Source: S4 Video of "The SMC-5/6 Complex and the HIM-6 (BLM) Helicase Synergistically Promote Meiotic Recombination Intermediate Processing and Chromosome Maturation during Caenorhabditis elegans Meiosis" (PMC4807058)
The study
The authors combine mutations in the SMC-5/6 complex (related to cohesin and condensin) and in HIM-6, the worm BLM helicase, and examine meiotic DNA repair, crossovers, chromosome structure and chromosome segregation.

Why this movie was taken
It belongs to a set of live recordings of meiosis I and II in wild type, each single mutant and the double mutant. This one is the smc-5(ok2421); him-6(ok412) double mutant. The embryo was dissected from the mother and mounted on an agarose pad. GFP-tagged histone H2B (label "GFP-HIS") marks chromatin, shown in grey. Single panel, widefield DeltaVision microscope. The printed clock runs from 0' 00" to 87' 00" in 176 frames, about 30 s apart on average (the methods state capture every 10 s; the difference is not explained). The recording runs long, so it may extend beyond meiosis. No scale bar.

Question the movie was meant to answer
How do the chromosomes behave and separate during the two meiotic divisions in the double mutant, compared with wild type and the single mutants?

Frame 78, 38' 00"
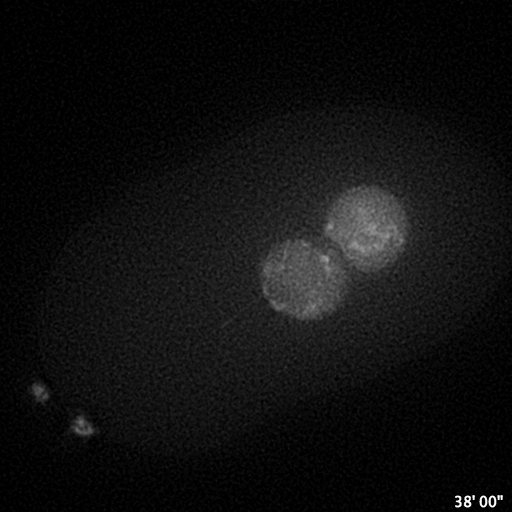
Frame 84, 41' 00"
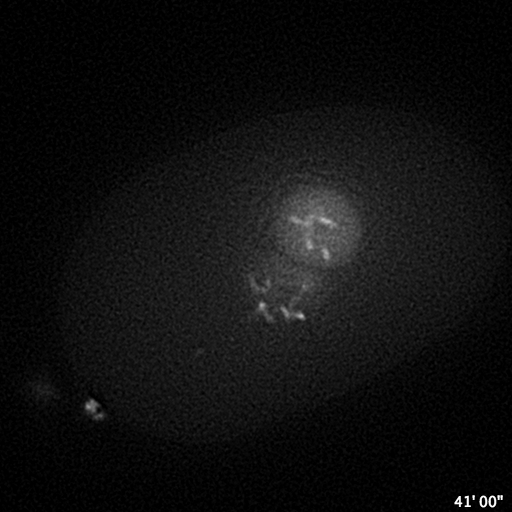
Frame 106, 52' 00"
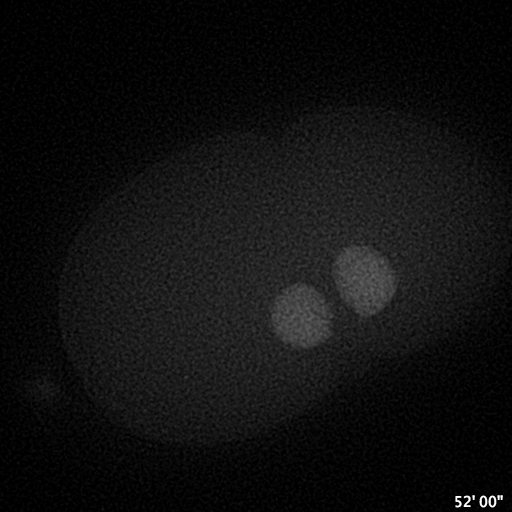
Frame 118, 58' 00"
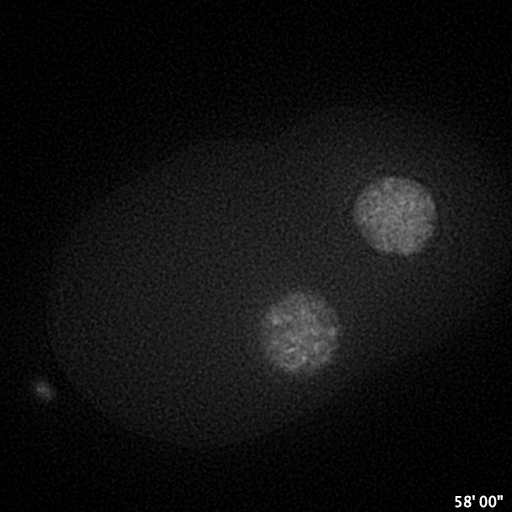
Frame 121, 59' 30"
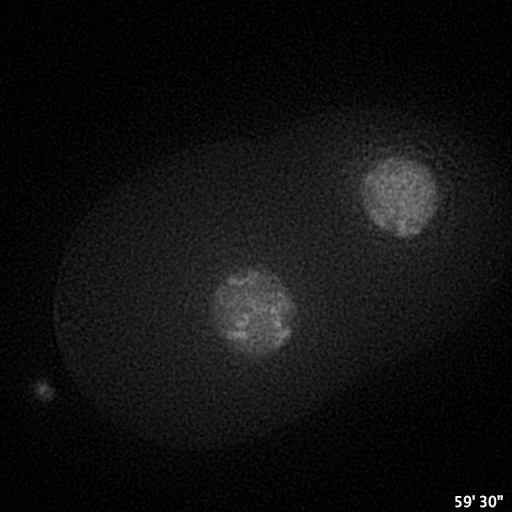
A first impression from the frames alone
Daughter nuclei of the first mitosis stop separating while a thin chromatin thread joins them. Seen: a faint GFP-H2B thread leaves the anterior set toward the posterior one at 47' 00", and the re-forming nuclei carry facing beaks around 49' 30" to 50' 00". The nuclei round up almost side by side at 52' 00". The notes measure only a quarter more spacing from 47' 00" to 52' 00", against about 2.5-fold in the him-6 recording. Established: spindle elongation and cortical pulling normally drive these nuclei apart. Inference: an unresolved DNA bridge, perhaps a dicentric chromosome made from meiotic damage or an unreplicated link, may resist the spindle. Since the nuclei separate later, the link would then have been cut or stretched out. A weak or damaged spindle could give the same stall.

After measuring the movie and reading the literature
Thin DNA thread, stalled nuclei in first division
In the one filmed worm embryo lacking two DNA-repair proteins, the two nuclei of the first cell division were linked by a faint DNA thread and stopped moving apart for about five minutes before separating; whether the thread caused the pause was not tested.

In the single smc-5; him-6 embryo filmed (1 of 1), the first mitosis leaves a chromatin connection between the anterior and posterior sets. Tags link the sets as anaphase starts, and at 50'00" the rounding nuclei carry facing beaks with a faint line between them. A line test exceeds same-frame nulls in frames 95-99 and 101-102 but not at 100 or clearly at 103. Its signal lies mostly at the ends, and early him-6 and wild-type anaphase frames exceed null too. The telophase beaks therefore carry the case, and an unbroken thread rests mainly on one frame.

The nuclei also stall. Distance rises to 78 px, stays at 72-78 px for about 4.5 min with a retreat to 73, then opens to 222 px by frame 124. From a matched 60 px, him-6 reaches 153 px in five minutes. At matched nuclear size the double is at 77 px, against 91 in wild type and 94 in him-6. The first reader's 1.25-fold versus about 2.5-fold is correct. Of three controls, only him-6 covers the whole window.

Whether the thread is the brake is untested: spindle poles, membrane and depth were not recorded and nothing was cut. For it, early anaphase runs near control speed, the pair shifts together away from the deeper furrow and parts once the furrow lies between, and AB daughters later reach 188 px, against general force loss. Against it, AB nuclei pause about two minutes at 66-68 px and P1 daughters creep, both without a visible thread; him-6 also slows briefly. Only the longer pause, closer spacing and retreat remain to be explained. I put the link as main cause of that excess at 0.5; a weaker spindle in this embryo is the main rival.

The source paper reports bridges in meiosis I and II from this movie; its text and Fig 4, as read, do not describe the zygotic division. The nearest work, PMC5820297, already shows first-division bridges, slower nuclear separation in lem-3; slx-4, and bridges retracting from the midbody after furrow completion; linkages at first mitosis were noted for slx-4. What is left is a new genotype for a known phenomenon, in one embryo. Its origin - meiotic joint molecule, rearranged chromosome or unreplicated DNA - is open. Filming more double-mutant embryos with poles and membrane marked, with and without spo-11 or brc-1, would decide.

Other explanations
1. Weaker or shorter spindle elongation or cortical pulling in this embryo, with the thread incidental: 0.3. For: no spindle marker, n=1, and thread-free pauses in AB and P1. Against: anaphase rate near control up to about 70 px; retreat and facing beaks.
2. One-sided furrowing or tilt out of the focal plane shortens the projected distance: 0.15. For: both nuclei shift together in frames 102-107. Against: the plateau starts at frame 98, before the shift, and both nuclei stay sharp. No z data to exclude it.
3. Phototoxicity or compression: 0.05. Later divisions, after more light, separate.
4. Thread is deconvolution flare or optics only: 0.15 for the mid-gap line; less for the beaks. Controls show flare beside condensed sets, not facing beaks on rounding nuclei.

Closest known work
PMC5820297 (opened), LEM-3 2018, is nearest: first zygotic division, histone-marked bridges, nuclear separation measured; lem-3; slx-4 separate more slowly (2.4 vs 4.0 um/100 s); capg-1 RNAi bridges resolve and retract from the midbody after furrow completion. What is left as new: the smc-5; him-6 genotype, and the plateau with slight retreat in one embryo.
PMC3715425 (opened): says linkages were identified in the first mitotic division of slx-4 embryos; its own him-6 combinations concern meiosis in the passages read.
PMC2770170 (opened): him-18; him-6 bridges between premeiotic nuclei.
PMC6007928 (opened): lem-3; slx-4 linkages in meiosis II.
PMC3715453 (opened) and PMC9266361 (opened): related mutants, no zygote bridge in the passages read.
PMC11975286 (queried, a check: no match to smc-5, him-6). Bembenek 2013 on condensin, bridges and cytokinesis: cited in PMC5820297, not found in the search, not opened.

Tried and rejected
Mid-gap profile peak and free minimum-path test did not separate thread frames from null; the path test is biased low beside bright sets, and a check's spiked 8-grey thread shows the straight-line version works, while a 4-grey one is missed. Straight-line score alone rejected as evidence because early him-6 and wild-type anaphase also exceed null. A plateau as abnormal in itself rejected: AB pauses without a thread. Repeated or spliced frames rejected. Gross scale difference rejected: embryo lengths 382-422 px.

